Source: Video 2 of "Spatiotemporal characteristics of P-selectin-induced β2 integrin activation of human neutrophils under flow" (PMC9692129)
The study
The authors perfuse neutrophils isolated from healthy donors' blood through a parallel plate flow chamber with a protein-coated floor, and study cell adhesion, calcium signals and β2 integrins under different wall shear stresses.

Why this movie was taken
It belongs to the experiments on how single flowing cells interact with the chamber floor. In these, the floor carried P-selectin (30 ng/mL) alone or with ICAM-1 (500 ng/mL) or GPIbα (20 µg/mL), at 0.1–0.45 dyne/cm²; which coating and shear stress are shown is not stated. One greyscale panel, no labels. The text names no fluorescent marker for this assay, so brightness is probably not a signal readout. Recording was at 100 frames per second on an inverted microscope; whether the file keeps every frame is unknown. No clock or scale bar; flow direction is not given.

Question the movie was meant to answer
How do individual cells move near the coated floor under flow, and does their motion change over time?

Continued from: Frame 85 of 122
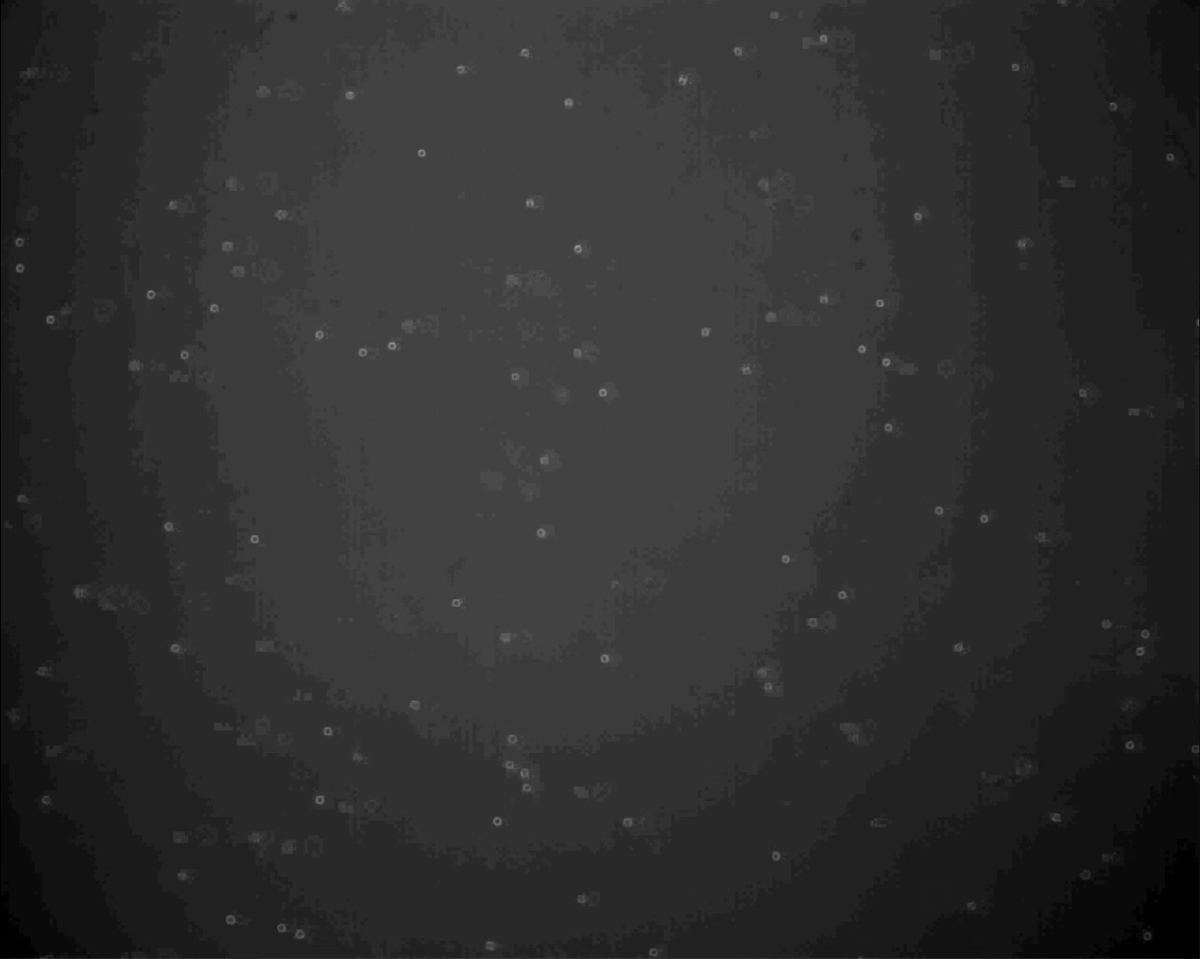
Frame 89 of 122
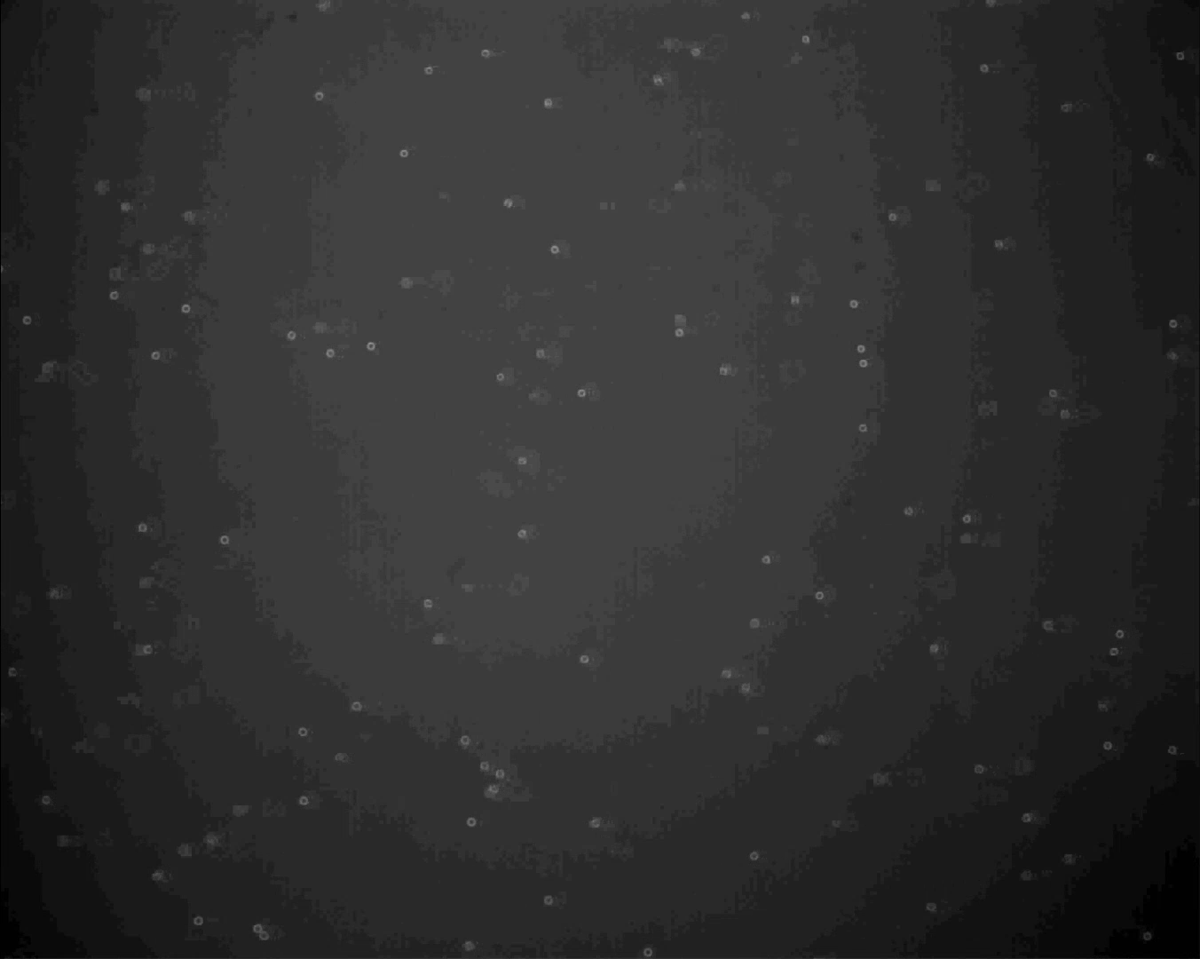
The neutrophil upstream of mid-field is holding to the floor for a second time, probably through P-selectin–PSGL-1 bonds. It shows no measurable displacement over four frames, while a neighbour starting about three diameters behind moves steadily up beside it and other nearby cells advance about three. This contrast argues against uneven flow or frame timing. It drifted until about frame 84, so this is a fresh capture; whether it will last, and whether integrins join in, cannot yet be judged.

The longest-held cell near the downstream edge does not move, and the far-upstream corner cell, still creeping before, is now fixed. The side cell slides just over half a diameter and then stops, so it has regained a grip about three diameters from where it let go. Bonds re-forming after a slip would do this.

In the mixed cluster, the matched pair still keeps its spacing at about three diameters of travel, while the other two cover about four to six and pull ahead. Most free cells continue at earlier speeds, so adhesion remains exceptional.

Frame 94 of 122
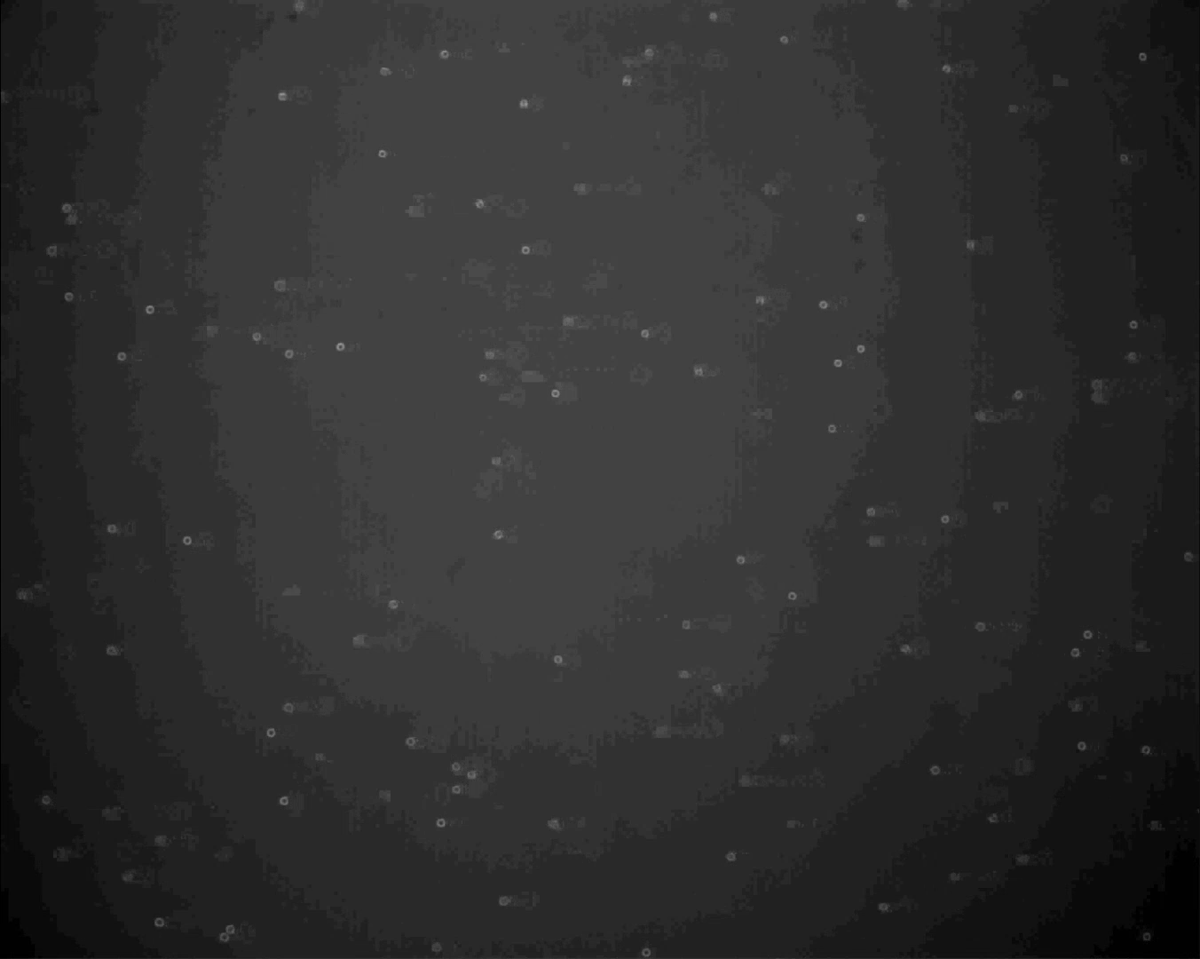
The neutrophil upstream of mid-field keeps its grip, so its hold now spans about nine frames. It has not shifted, while the neighbour that had drawn level slides past and ends about three diameters ahead. The two cells separate smoothly, so the mover shows no sign of being captured by the attached cell. P-selectin–PSGL-1 bonds could account for the hold, but its duration cannot show whether integrins contribute.

The long-held cell near the downstream edge and the one in the far-upstream corner also stay fixed. The cell at the side of the field creeps by a fraction of a diameter, again fitting slipping or stretching bonds.

Drifting cells mostly cover three to six diameters. A blurred cell merges in outline with a slower sharp cell and then runs well ahead, while the sharp one keeps moving: another crossing at different heights. The matched pair in the mixed cluster still travels together, so a shared fluid layer or weak contact both remain possible. I see no new arrest.

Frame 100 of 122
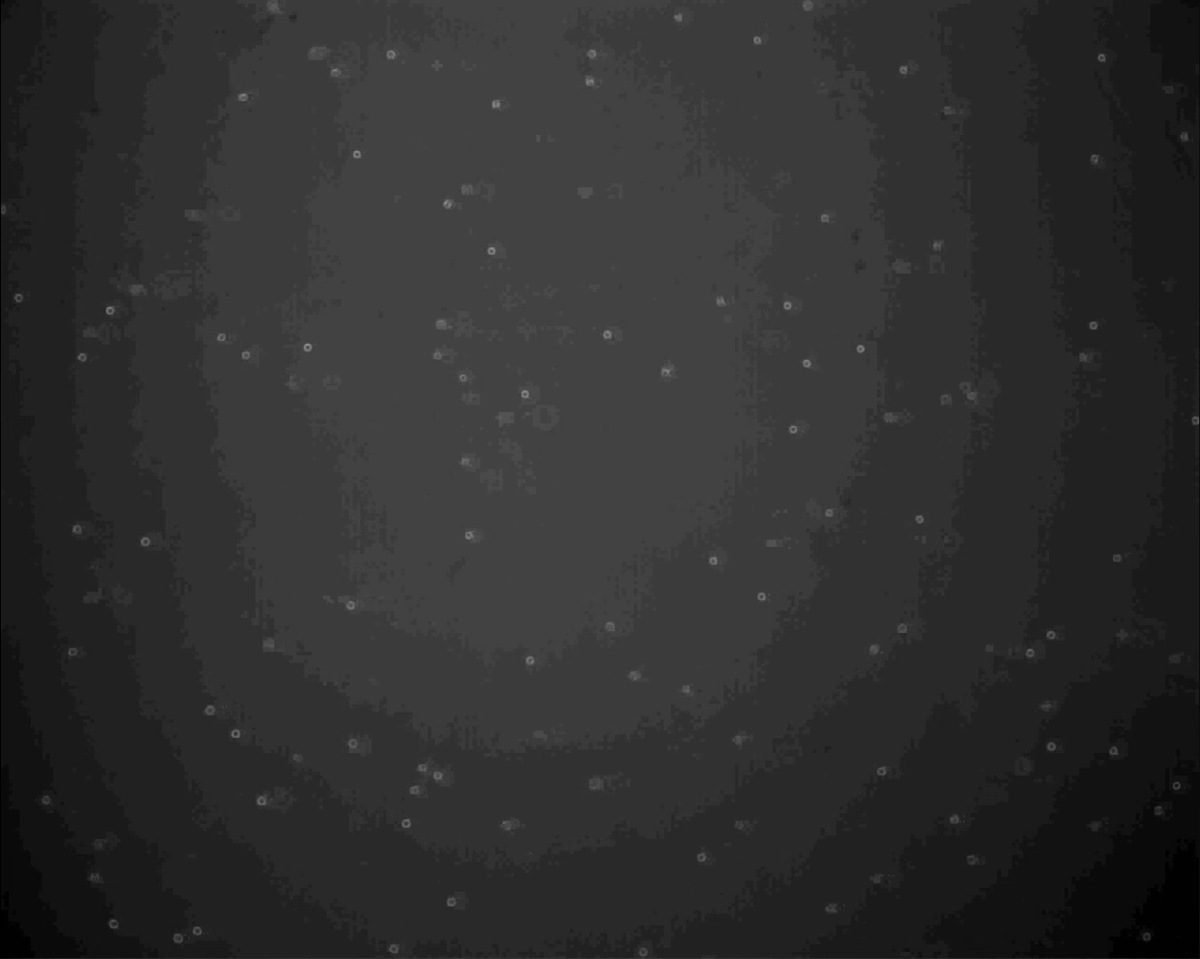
The neutrophil upstream of mid-field still shows no displacement, so this second hold has lasted about fifteen frames, longer than its first, of about seven. That does not make it firm arrest: two other cells held for nearly thirty frames and then let go. The neighbour that slid past it continues about four diameters downstream, free of it. Long-lived or repeatedly renewed P-selectin–PSGL-1 bonds could suffice. In other work, stops on P-selectin lengthen when ICAM-1 is added, which points to β2 integrins [PMC10164934], but the coating here is unknown, so their involvement remains a guess. The downstream-edge and far-upstream corner cells also hold, and the side cell creeps less than half a diameter.

Elsewhere, one cell overtakes a slower one, covering about nine diameters to its neighbour's four, without either pausing. This again fits different heights in the shear. A fainter, nearly touching pair travels about fifteen diameters together and changes its arrangement only slightly; a linked doublet is possible, but so are two cells sharing a fast fluid layer. Most sharp cells still cover three to six diameters, with no new arrest.

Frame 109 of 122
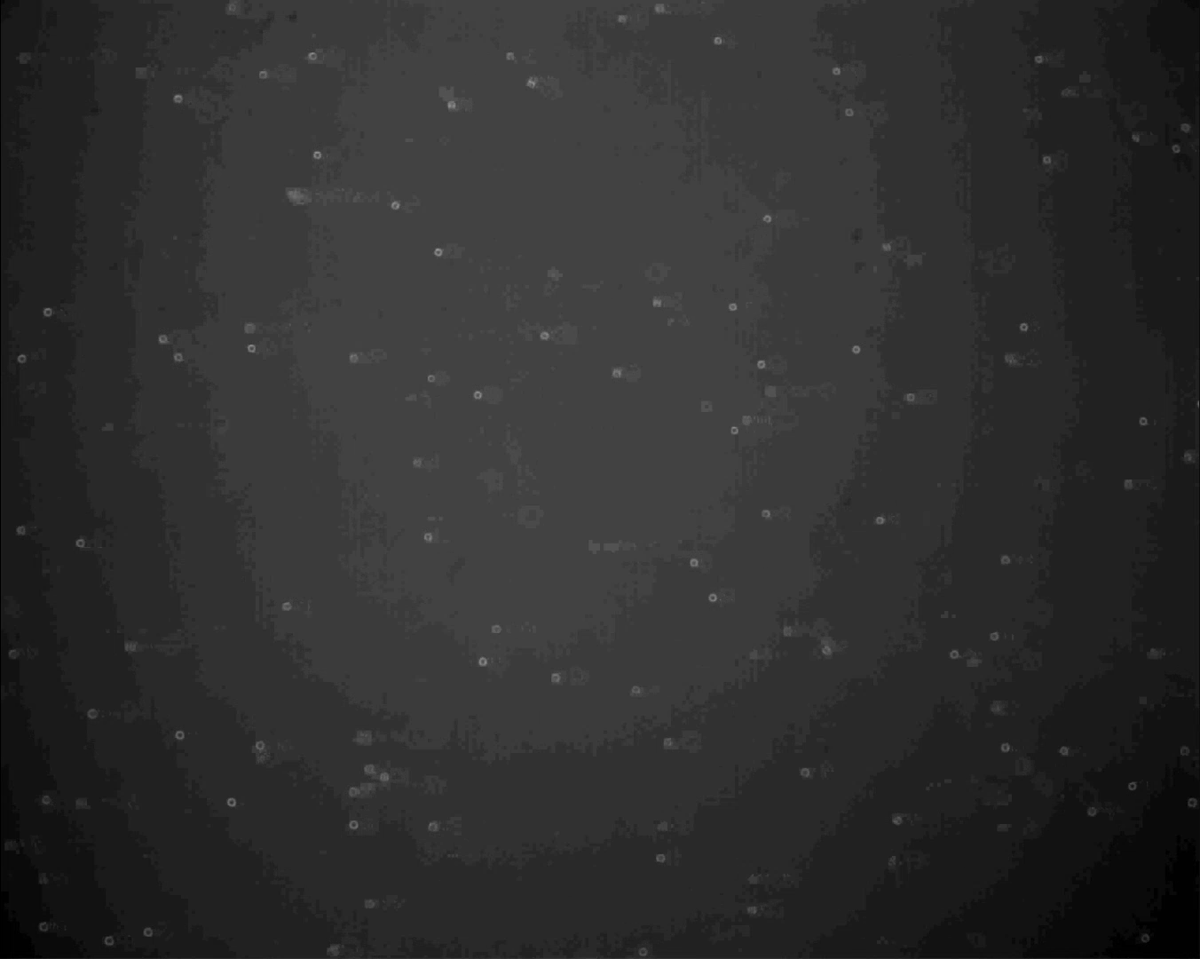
A drifting neutrophil upstream of mid-field tethers briefly and lets go: it drifts, stands almost still over about frames 102–106, then moves on slightly slower than before, covering only about two diameters in nine frames. Nearby cells keep their pace, so P-selectin–PSGL-1 bonds forming and failing explain it better than flow. This is the cell that released far upstream near the start, so it too has been held twice.

The other cell held upstream of mid-field looks less rigidly anchored: it creeps about half a diameter, then nearly stops again, while the downstream-edge cell shows no shift. Stretching tethers, or a few bonds failing and being replaced, could allow this. The side cell now stays in place, and the far-upstream corner cell barely shifts.

Most sharp cells cover about four to nine diameters. Two cells that nearly touched upstream part, covering over twenty and about seven diameters, so no lasting cell–cell bond holds them. The matched pair in the cluster keeps its spacing over about six diameters, so weak contact remains possible.

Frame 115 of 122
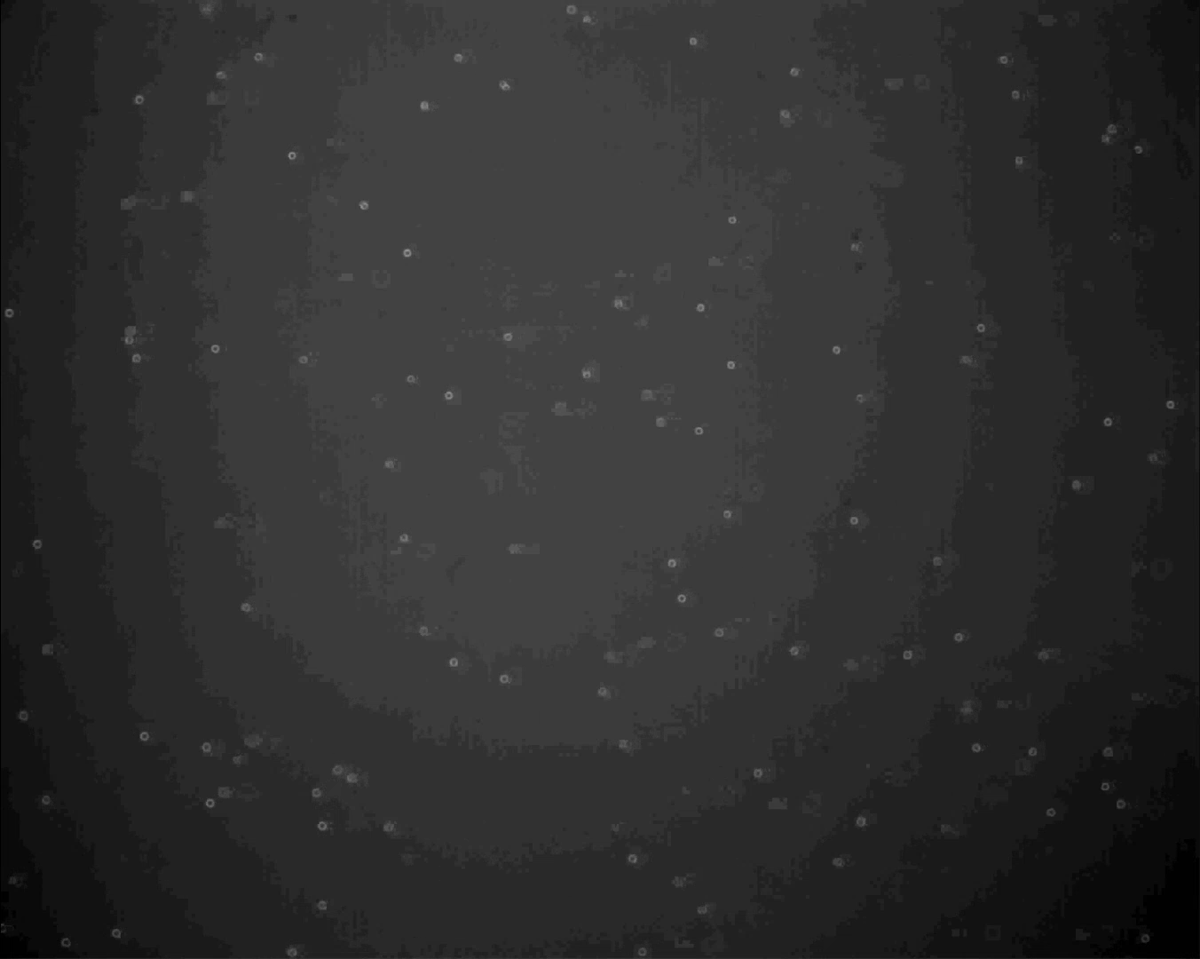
One grip fails as another forms. The neutrophil held upstream of mid-field stays still until about frame 110, then moves steadily, ending about two diameters downstream at the pace of a slow drifter. Failing P-selectin–PSGL-1 bonds, without enough replacements, could cause this; its release needs no integrin step, nor does it exclude one. At one side of the field, the cell that faltered near frame 30 brakes sharply around frame 113 and barely moves in the last step, while a neighbour just ahead keeps going. It is probably tethered by new bonds, though two frames cannot show how well.

The downstream-edge, far-upstream corner and opposite-side cells stay in place, so their grips outlast the one that failed.

Free cells mostly advance three to six diameters in six frames. Two faster cells overtake neighbours, each covering about ten diameters to the neighbour's four, and neither partner visibly stops; different heights in the shear still explain this. The cluster's matched pair keeps its spacing over almost four diameters, so weak contact or a shared fluid layer both remain possible. Downstream, a faint cell has just caught a slower one after about fourteen diameters, and their separation is not yet visible.

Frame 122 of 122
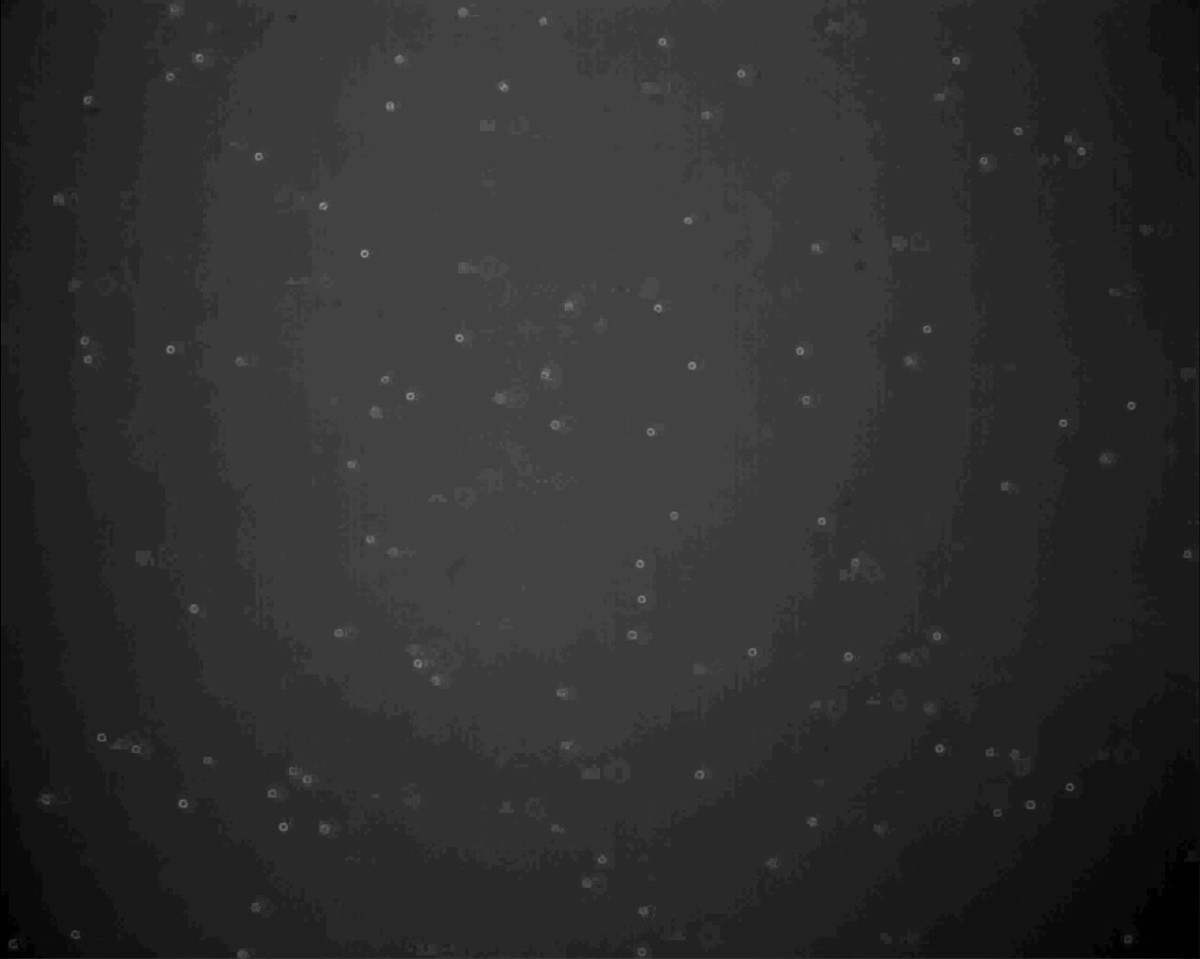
The floor is still catching and losing neutrophils as the movie ends. Upstream of the middle, a cell drifting at ordinary speed brakes over about two frames and stands still from frame 119, while fainter cells run past. The side cell that braked near frame 113 does not move, and neither do the opposite-side cell and the downstream-edge cell. The far-upstream corner cell, held since about frame 83, slips by nearly two diameters. P-selectin–PSGL-1 bonds forming in one place and failing under drag in another would allow all this; an integrin contribution cannot be judged.

The pending downstream contact ends as a crossing: the faint cell runs about nine diameters ahead in four frames while its partner keeps drifting. A close upstream pair also splits, with travel of about nine and four diameters. Both fit different heights in the shear better than lasting cell–cell bonds. The matched pair keeps its spacing over nearly five more diameters, so weak contact remains possible.

Most sharp cells cover about three to nine diameters, near earlier rates. The movie therefore shows no progressive slowing: drifting cells are caught a few at a time and usually let go, and sustained rolling was not demonstrated.

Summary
Neutrophils under flow are carried by the fluid until receptor bonds with the floor resist the drag. PSGL-1–P-selectin bonds make and break quickly, giving tethers or rolling; β2 integrins can strengthen the grip if their ligands are present. Here most cells drift throughout. Sharp cells travel about half to one diameter per frame (median 0.7), and blurrier cells move faster, as expected in higher layers of sheared fluid.

About ten drifting cells stop, brake or falter, and many move on. One upstream holds from about frame 33 to 61; one near the downstream edge from 28 to 56; another there from 52 to 63. One cell upstream of mid-field holds twice (56–62 and 85–110). Another, held at the start, is freed by frame 12 and pauses again at 102–106. Two more are caught near frames 114 and 119 and still hold at the end. One downstream-edge cell stays fixed in all 122 frames.

Passing cells overtake one another, and run past held cells, without lasting capture. If every frame was kept, the movie spans about 1.2 s, but the speeds and shared uneven steps suggest skipped frames and roughly 5 s.

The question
Individual neutrophils mostly travel steadily along the flow, at speeds that probably depend on height. The movie answers this partly. Overtaking is clear in frames 23–34 and 69–79. The typical speed of drifting cells is the same in each sixth of the movie.

Single cells do change. They brake within a few frames, stand still or creep, then regain about their earlier drift speed, so reversible bonds explain the holds better than slow fluid. The number held rises from two at the start to about six near frame 60, falls to two by 69–79, and is about four at the end. Capture and release roughly balance, with no build-up. On the likely timescale, the holds last from about 0.2 s to over 1 s. The longest captured hold, the side cell from about frame 24, slips near frames 79–87 and grips again. Sustained rolling was not demonstrated. Unknown coating, shear stress and frame timing prevent attributing these holds to P-selectin, ICAM-1 or GPIbα.

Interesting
1. Three held cells let go within frames 61–64, and one a few frames earlier, though the free cells did not speed up. I am sure of the releases; chance is the simplest cause. Longer recordings with more captures, and a tracer for flow speed, would show whether releases cluster.

2. Release is usually gradual, and several held cells creep by a fraction of a diameter. This could mean stretching membrane tethers, known from rolling neutrophils [PMC8230032], or bonds failing a few at a time. I am sure of the creep, less of its cause. Membrane dye at high magnification would show tethers; P-selectin block would test the bonds.

3. One close pair travels together for the whole movie. Its spacing varies between about one and two diameters in the first half, then settles near two, and its speed rises by about a sixth. Changing spacing argues against a rigid doublet; a shared fluid layer is likelier, though a loose link is possible. Blocking L-selectin or PSGL-1, with height-resolved imaging, would test this.

4. One cell's grip outlasts the movie. It could have more bonds, active integrins or prior damage. Other work finds neutrophils can adhere firmly on P-selectin alone, without chemokine [PMC5291781], so integrin engagement cannot be assumed. Reporters of β2-integrin activation, calcium and viability, with β2 blockade, would separate these.

